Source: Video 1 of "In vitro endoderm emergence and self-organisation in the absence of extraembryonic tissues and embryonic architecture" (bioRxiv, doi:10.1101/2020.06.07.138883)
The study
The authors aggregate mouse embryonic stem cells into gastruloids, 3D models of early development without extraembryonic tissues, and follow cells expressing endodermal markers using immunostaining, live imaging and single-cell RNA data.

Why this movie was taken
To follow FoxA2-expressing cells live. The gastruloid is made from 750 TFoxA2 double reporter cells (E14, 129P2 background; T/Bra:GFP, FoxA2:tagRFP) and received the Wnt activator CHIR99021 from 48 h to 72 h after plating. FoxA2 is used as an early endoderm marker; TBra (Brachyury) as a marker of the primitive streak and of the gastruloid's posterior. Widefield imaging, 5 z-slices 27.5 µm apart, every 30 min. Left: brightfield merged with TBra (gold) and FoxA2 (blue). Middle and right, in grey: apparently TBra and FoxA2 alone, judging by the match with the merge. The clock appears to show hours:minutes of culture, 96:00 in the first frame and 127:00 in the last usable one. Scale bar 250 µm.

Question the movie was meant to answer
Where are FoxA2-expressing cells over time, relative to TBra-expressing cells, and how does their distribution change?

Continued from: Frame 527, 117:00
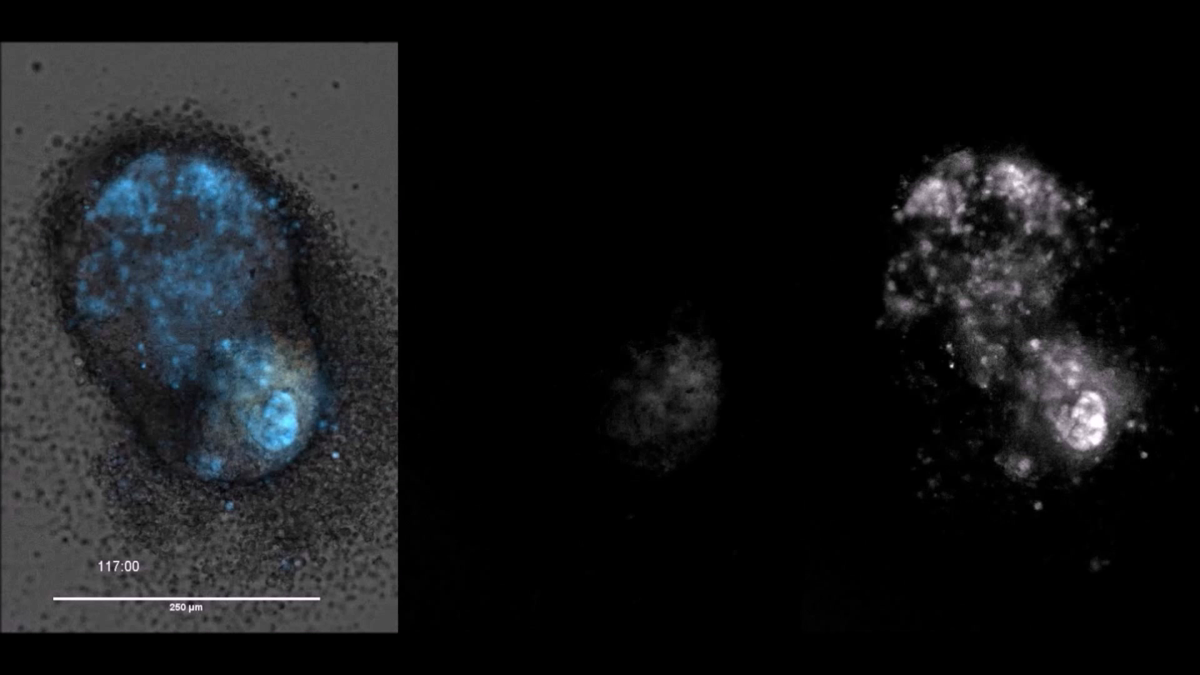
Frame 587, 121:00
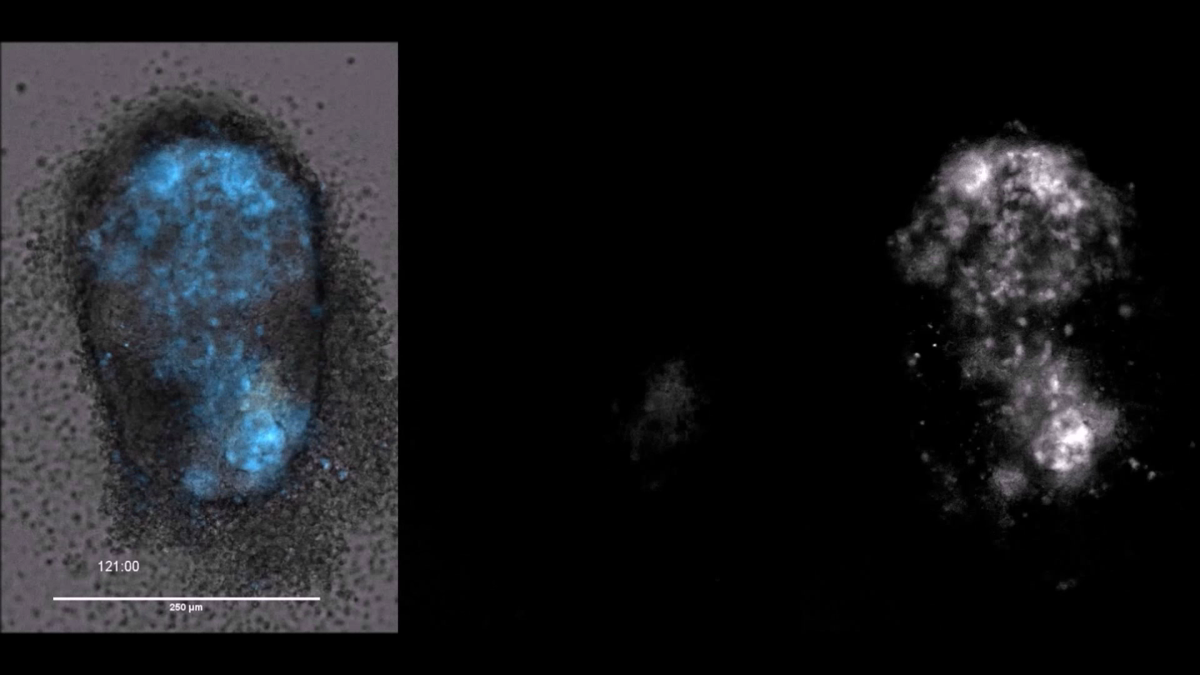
The posterior is losing its TBra state further while FoxA2 expression persists. By 121:00 the weak TBra domain has shrunk to a small patch just anterior to, and partly overlapping, the FoxA2 body on the posterior flank. Continued TBra shutdown is likely, although bleaching and signal falling below the display range would also shrink the patch.

That FoxA2 body stays compact but does not keep its smooth rim. From 117:30 it becomes irregular, then rounds again as a lumpy cluster with small gaps, so my early epithelial wall reading at 117:00 is weakened. Lasting cohesion is better supported than a stable lumen.

At the anterior tip, the two patches draw slightly closer and the gap between them partly fills, giving a nearly continuous cap by about 119:30 that still holds two bright foci at 121:00. Anterior FoxA2 signal rises by about a third while the posterior total hardly changes, so cells are probably raising FoxA2 or multiplying there rather than arriving from the posterior. FoxA2 cells thin out at the waist, leaving anterior and posterior populations linked by a sparse bridge. The waist itself is not thin: tissue lacking both markers fills it, so the gastruloid becomes one smooth ovoid, about 7% longer than at 117:00 and no wider.

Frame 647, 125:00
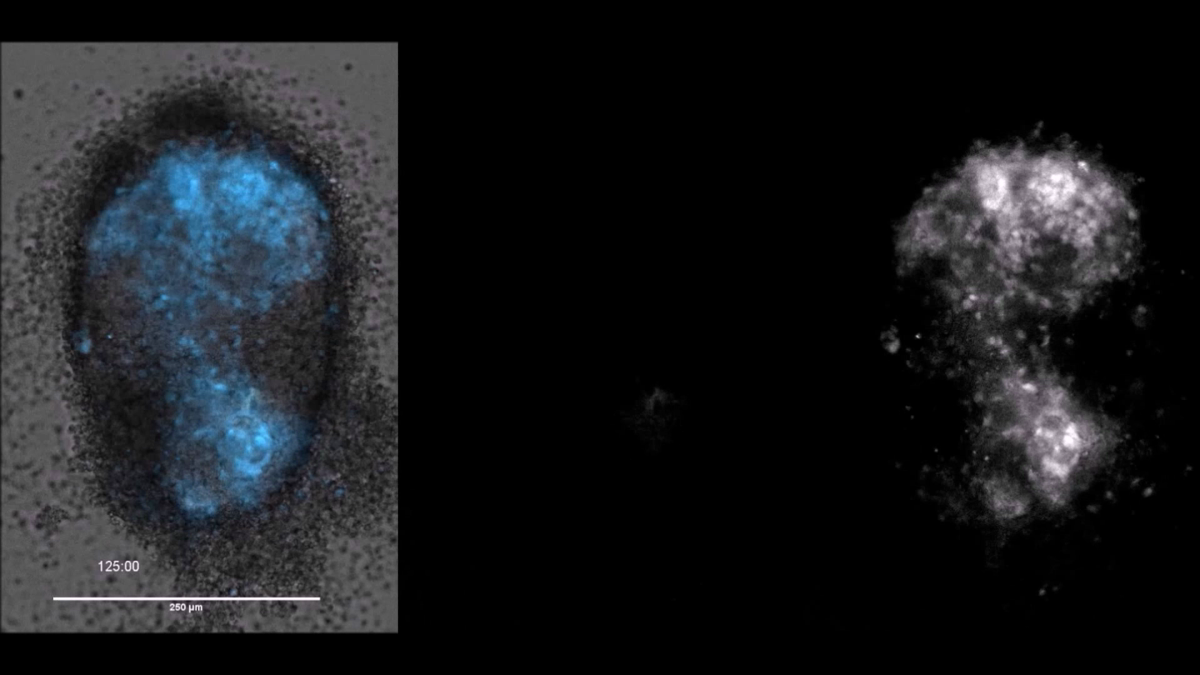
The FoxA2-expressing cells at the anterior tip keep two denser foci, roughly 50–60 µm apart, within one growing cap. These continue the two patches present there since 114:30; they stand out as rounded knots at 122:30–123:00, blur around 124:00 and are distinct again at 125:00. The first briefly looks like a ring around a darker centre at 123:00–123:30, but this does not hold steadily enough to call a lumen. The cap itself brightens and broadens, its bright area growing by about half since 121:00, while posterior FoxA2 signal stays level. Behind the cap, a FoxA2-poor pocket becomes more distinct, as expected if FoxA2 cells adhere to each other and exclude other cells, though FoxA2 upregulation in the cap could contribute.

The posterior-flank body keeps dark gaps inside a bright rim throughout, so an epithelial cyst looks somewhat more plausible than I judged at 121:00; enclosed FoxA2-negative cells remain possible. Its outer edge blends into dimmer FoxA2 tissue, and the posterior-tip clump broadens.

TBra signal falls almost to background, probably through continued shutdown with bleaching contributing, while FoxA2 persists around it. The sparse waist bridge still links both populations.

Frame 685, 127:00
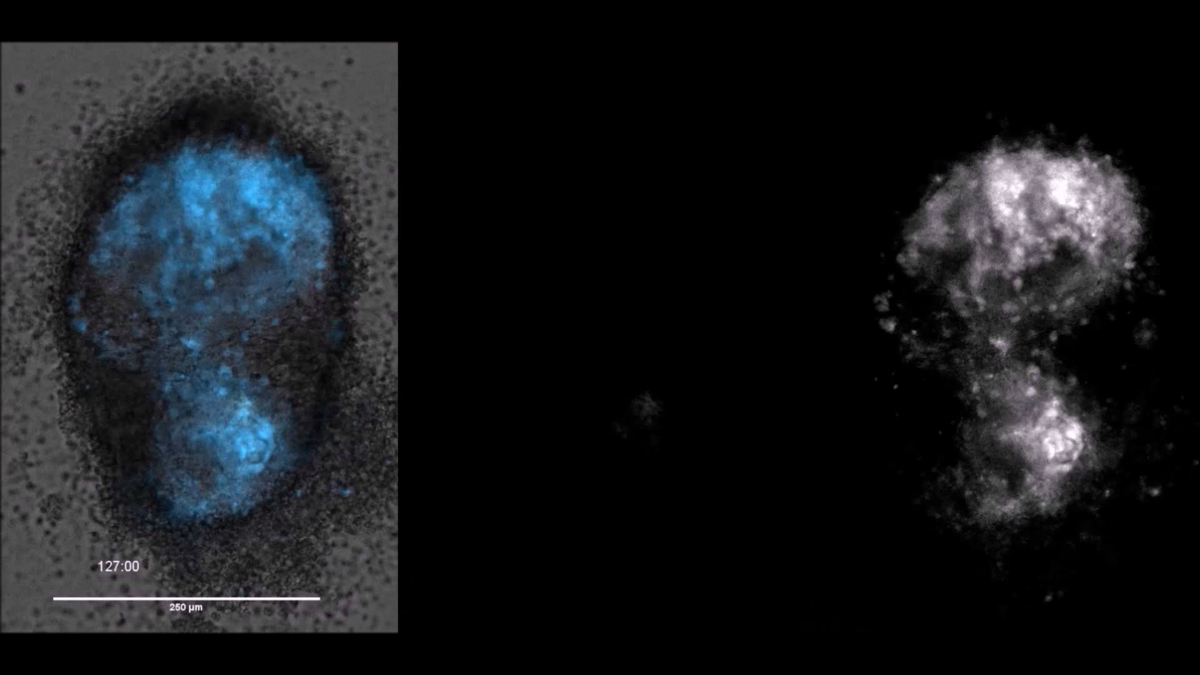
FoxA2-expressing cells keep their two-ended arrangement while the anterior mass goes on growing. The two foci at the anterior tip hold their spacing of about 50–60 µm to 127:00 but stand out less, because the tissue between and around them brightens; the cap is filling in around lasting foci rather than splitting into separate aggregates. Behind them, the FoxA2-poor pocket changes from a rounded gap to an arched one, bounded posteriorly by a dim, smooth band of FoxA2 tissue, and a second gap opens toward the opposite flank. These could be cavities or FoxA2-negative cells enclosed by a cohesive FoxA2 sheet.

The posterior-flank body retains its bright rim and inner gaps, although their pattern shifts, so it is lasting but not proven to be a cyst. The posterior-tip clump becomes more diffuse.

TBra is now barely detectable. Overall, FoxA2 cells have gone from scattered cells near the TBra boundary to two cohesive masses of unequal size, still linked by the sparse waist bridge, and they outlast detectable TBra signal. The anterior signal has risen at least fivefold while the posterior one is about where it started, so FoxA2 reporter has been added in the anterior rather than simply moved there.

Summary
After a CHIR-driven Wnt pulse, this gastruloid has a TBra-expressing posterior half and a TBra-negative anterior half at 96:00. FoxA2-expressing cells crowd just anterior to the TBra boundary, thin out farther forward, and show weaker, mottled signal within the posterior. By 99:30 the anterior ones are still scattered, and by 103:30 they are more numerous and occupy more of the anterior half. From about 106:00, local clusters build near the anterior tip and at the margin of the TBra domain, and they last for hours (111:30). By 114:30–117:00 the gastruloid carries two patches at the anterior tip and a compact, gap-containing oval body on the posterior flank. The two tip patches persist as foci to 127:00 while the tissue around them fills in, so that FoxA2 cells form a large anterior mass and a smaller posterior one, joined by a sparse bridge. Tissue negative for both markers fills the waist around that bridge from about 114:30, turning the peanut shape into a smooth ovoid by 121:00. Anterior FoxA2 signal rises at least fivefold while the posterior total stays about level, so new reporter, through expression or division, must add to any gathering by adhesion or movement. TBra signal shrinks and fades almost to background, probably through shutdown, with GFP bleaching perhaps adding to it.

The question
The movie answers this partly. It shows clearly that FoxA2-expressing cells go from scattered cells, densest at the TBra boundary (96:00, 99:30), through local clusters in both halves (111:30, 117:00), to two cohesive masses (127:00), with the balance of signal shifting from posterior to anterior. They lie anterior to the TBra domain, at its margin and, in projection, over it, so they neither stay at the boundary nor gather at one pole, and they outlast detectable TBra. The posterior FoxA2 signal is not simply TBra-reporter bleed-through, because it stays level while GFP fades more than tenfold. The movie does not show whether anterior cells came from TBra-expressing cells, whether single posterior cells co-express both markers, or how much migration, division and new expression each contribute. Widefield imaging every 30 min does not allow cell tracking, and FoxA2 alone does not prove endoderm.

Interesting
1. The posterior-flank body, about 60–70 by 45 µm, keeps a bright rim around dark gaps for most of 117:00 to 127:00, with shifting shape. It could be an epithelial cyst or FoxA2 cells enclosing negative ones. I am confident it is cohesive but unsure about a lumen. Confocal staining for E-cadherin, ZO-1, podocalyxin and Sox17 would test this.

2. The larger mass forms at the anterior tip, far from the TBra boundary, and leaves FoxA2-poor pockets behind it (127:00). In other gastruloids an E-cadherin/FoxA2 core forms at the TBra-rich tip (PMC9033300), or endoderm peaks about 30% along the axis from the posterior and varies greatly between samples (PMC13623378). The anterior gain without a posterior loss favours local FoxA2 upregulation or division over transfer; cells may still sort by adhesion. Focus and tissue depth limit this reading. Photoconverting boundary cells, tracking by light sheet, and mosaic E-cadherin loss would separate these.

3. TBra fades nearly completely, last on the waist side of the posterior, and the gastruloid grows without becoming more elongated (length to width about 1.5 at 96:00 and 1.4 at 127:00), whereas many gastruloids keep a TBra-positive posterior while elongating (PMC5702072). This one may be losing its posterior progenitors, though the background in the TBra channel fades too, so bleaching or imaging could exaggerate it and my confidence is low to moderate. Unilluminated siblings stained for TBra at 127 h, and a second CHIR dose, would test this.

